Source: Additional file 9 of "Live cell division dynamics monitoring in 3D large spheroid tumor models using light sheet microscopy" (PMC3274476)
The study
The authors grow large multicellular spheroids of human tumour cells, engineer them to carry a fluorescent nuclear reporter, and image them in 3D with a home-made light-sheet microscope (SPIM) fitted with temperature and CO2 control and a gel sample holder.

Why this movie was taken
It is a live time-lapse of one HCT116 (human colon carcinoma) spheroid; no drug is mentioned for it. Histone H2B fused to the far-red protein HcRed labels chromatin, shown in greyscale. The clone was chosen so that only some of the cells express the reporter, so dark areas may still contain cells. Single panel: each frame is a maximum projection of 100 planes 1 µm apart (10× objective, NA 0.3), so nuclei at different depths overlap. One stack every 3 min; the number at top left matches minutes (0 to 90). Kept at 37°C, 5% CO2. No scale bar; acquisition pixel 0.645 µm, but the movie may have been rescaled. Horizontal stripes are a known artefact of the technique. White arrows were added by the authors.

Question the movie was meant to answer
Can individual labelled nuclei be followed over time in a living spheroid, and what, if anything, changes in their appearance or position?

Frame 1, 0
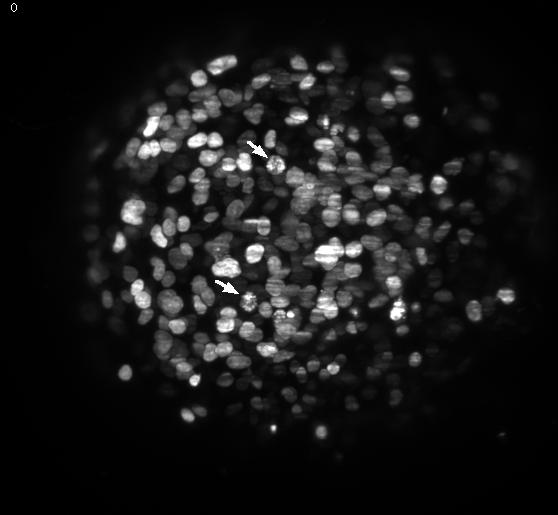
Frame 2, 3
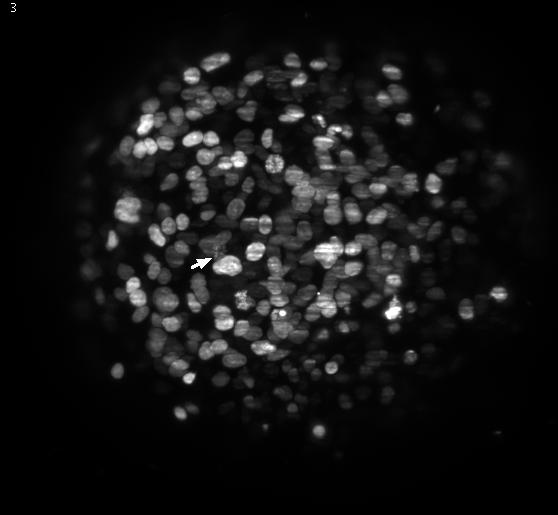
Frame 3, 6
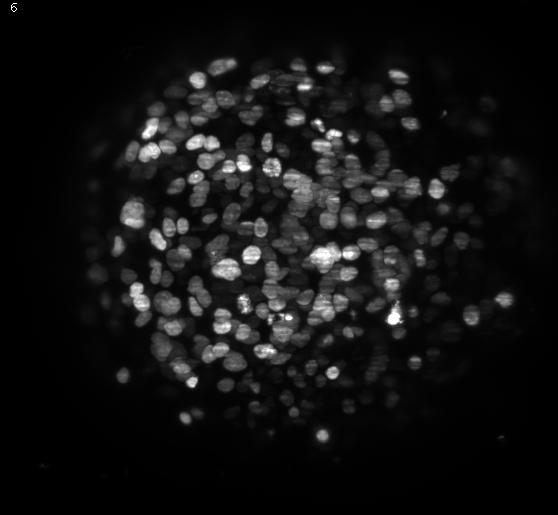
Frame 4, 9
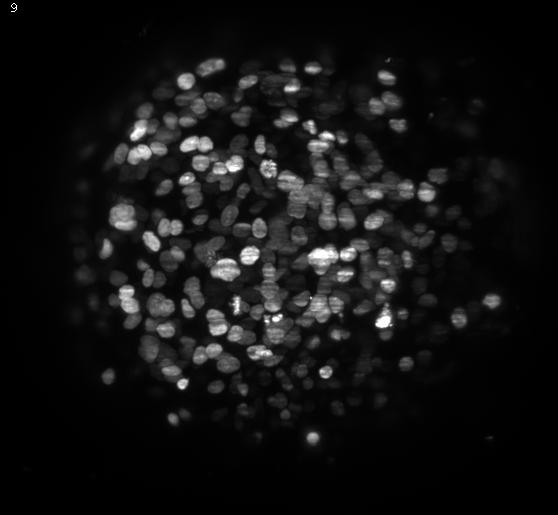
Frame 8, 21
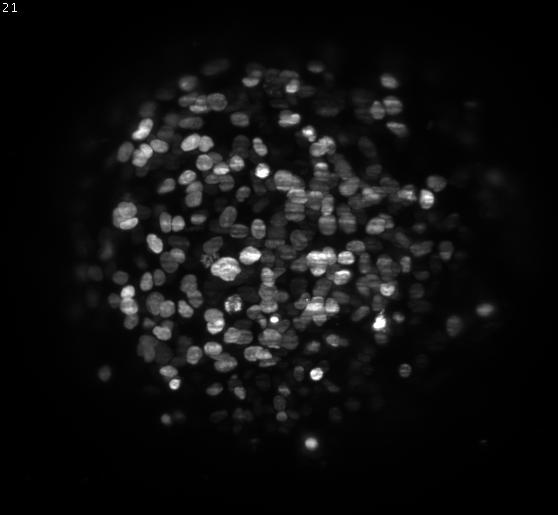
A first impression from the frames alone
Three cells are already condensing at the start, yet no labelled nucleus clearly enters mitosis in the next 90 minutes. Frames: the two arrowed cells and the faint cell have clumped or speckled chromatin in the first two stacks, and two go on to supported divisions. No other nucleus clearly passes through clumping, plate and split later. Established: cultured HCT116 cells double in under about a day, so a growing population of this many visible nuclei should give several new entries in 90 min; stress can hold late-G2 cells before commitment while committed cells finish. Inference: imaging light, mounting or temperature change may have blocked new entry when recording began. Slow cycling in the spheroid, overlap and poor axial resolution could also explain it, so the missing entries may be a detection limit.

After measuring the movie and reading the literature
One nucleus probably enters mitosis during the movie
The claim that no cell starts dividing after filming begins probably fails: one unmarked nucleus is smooth for about 24 minutes and then looks condensed from 27-30 minutes, and at least four cells, not three, are condensed at the start, so whether new divisions became rarer cannot be told from this movie.

The tests that would settle this are missing: raw planes, an unilluminated control and a second undrugged time-lapse. My two automatic detectors also failed on known mitoses, so everything below is a by-eye count in one spheroid.

The first reader saw three cells condensing at the start and no later entry in 90 minutes, and suggested that imaging stress blocked entry. The three are real. The lower cell splits at 21-24 min and the faint one at about an hour; the upper becomes compact at 12 min without a clear split. A fourth, unarrowed cell is clumped in frame 1 and is two plates by frame 3. So four of about 220 detected peaks, not three, are condensed at the start.

One more cell changes later. A nucleus on the right is smooth for nine frames (0-24 min), lumpy at 27 min and a ball of clumps from 30 min, later compact, ring-like and then reopening. Its texture index goes from 0.065 to 0.109 in two frames and peaks at 0.142; two neighbours stay below 0.08. I read this as mitotic entry after nine stacks, at about 75%.

Several measurements weaken that. Its summed signal rises 1.81-fold from frame 9 to 13, above all 117 nuclei tested (maximum 1.43) and above the upper cell's 1.44. From frames 6-8 the rise is only 1.14-1.34, so frame 9 may be a dip, but another mitotic cell sliding into view is possible. Its peak rise barely exceeds the maximum of the 117, frame-to-frame correlation is 0.75-0.88, and no daughters are resolved.

What is left is that I saw no convincing entry after 30 min. That is not a measured absence: signal halves, the spheroid drifts, and frames 23-24 look truncated. Expected entries run from 1.4 to 12.7 with assumed growth rates. Four at the start against one later gives P of 0.02-0.09, a weak hint of shortage before allowing for selection of the field. None of the four other movies opened can test it.

The source paper follows marked cells and, in the text and figures I read, gives no entry rate or dark control. The nearest paper opened, from the same group, followed 104 control mitoses in HCT116 spheroids under similar imaging. Light inhibition of entry is already known. An immediate, complete block is therefore unlikely; a partial or delayed one, and every cause, remain untested. Nothing new is established.

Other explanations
(a) Immediate, complete block to entry by imaging stress. Against: the one event, if it is mitosis. About 0.05. Partial or delayed block: for, signal halves, and the three early transitions (upper about 12 min, faint about 15, new 27-30) all fall in the first third (post hoc chance about 0.04, own arithmetic); against, n = 3, timing by eye, worsening detection, no dark control. About 0.10; cause untested.
(b) Normal entry rate, missed by projection, stripes, bleaching and drift: cannot be bounded because the detectors failed. Overlaps with the best explanation.
(c) Slow cycling or low growth fraction: expected entries run from 1.4 to 12.7 and P(<=1) from 0.58 to under 0.001 with assumed inputs. Not decisive. Overlaps with the best explanation.
(d) Selection of a field with visible mitoses: 4 at start versus 1 later gives P 0.017, 0.049 or 0.094 for 30, 45 or 60 min visible duration, before allowing for selection. These favour some shortage, weakly.
(e) The later event is a different mitotic cell moving into view over the smooth nucleus (about 0.15; the excess signal fits this) or a dying cell (about 0.10). Either would restore the count of zero new entries, though not its cause.

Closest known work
Nearest opened: PMC5993719 (passages). Same group; HCT116 H2B-mCherry spheroids in Phytagel, stacks every 4 min for up to 4 h; prometaphase and metaphase fully monitored in 98 of 104 control mitoses, with cells already condensing at the start marked separately. Same: cell type, method, both kinds of cell. Differs: measures phase durations, not entry over recording time.
PMC10620154 (passages): cites that excitation light, especially 488 nm, inhibits mitotic entry dose-dependently; shows light prolongs mitosis in monolayer. PMC12738901 (passages): dose-dependent light delay of division; 630 nm only at the highest dose, 60 J/cm2. Both cover the proposed mechanism; they differ in culture, wavelength and controls.
PMC3848935 (passages): confinement and mitosis in spheroids; no such time-lapse in the passages seen. Abstract only: PMC5007458, PMC5438690.
Left as new: nothing established.

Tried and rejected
Two automatic speckle rankings: failed on known mitoses. Summed-signal conservation as proof that the smooth and clumped nucleus are one object: not passed from frame 9 (1.81-fold against maximum 1.43 of 117), roughly passed from frames 6-8. Late candidates not accepted: (405,120), two lobes at 27-39 min without visible condensation; (303,390), overlap, one of the pair vanishing in frames 23-24; (345,330), lobed throughout. Paclitaxel lower arrow: field jump. Poisson expectation: too dependent on assumptions.

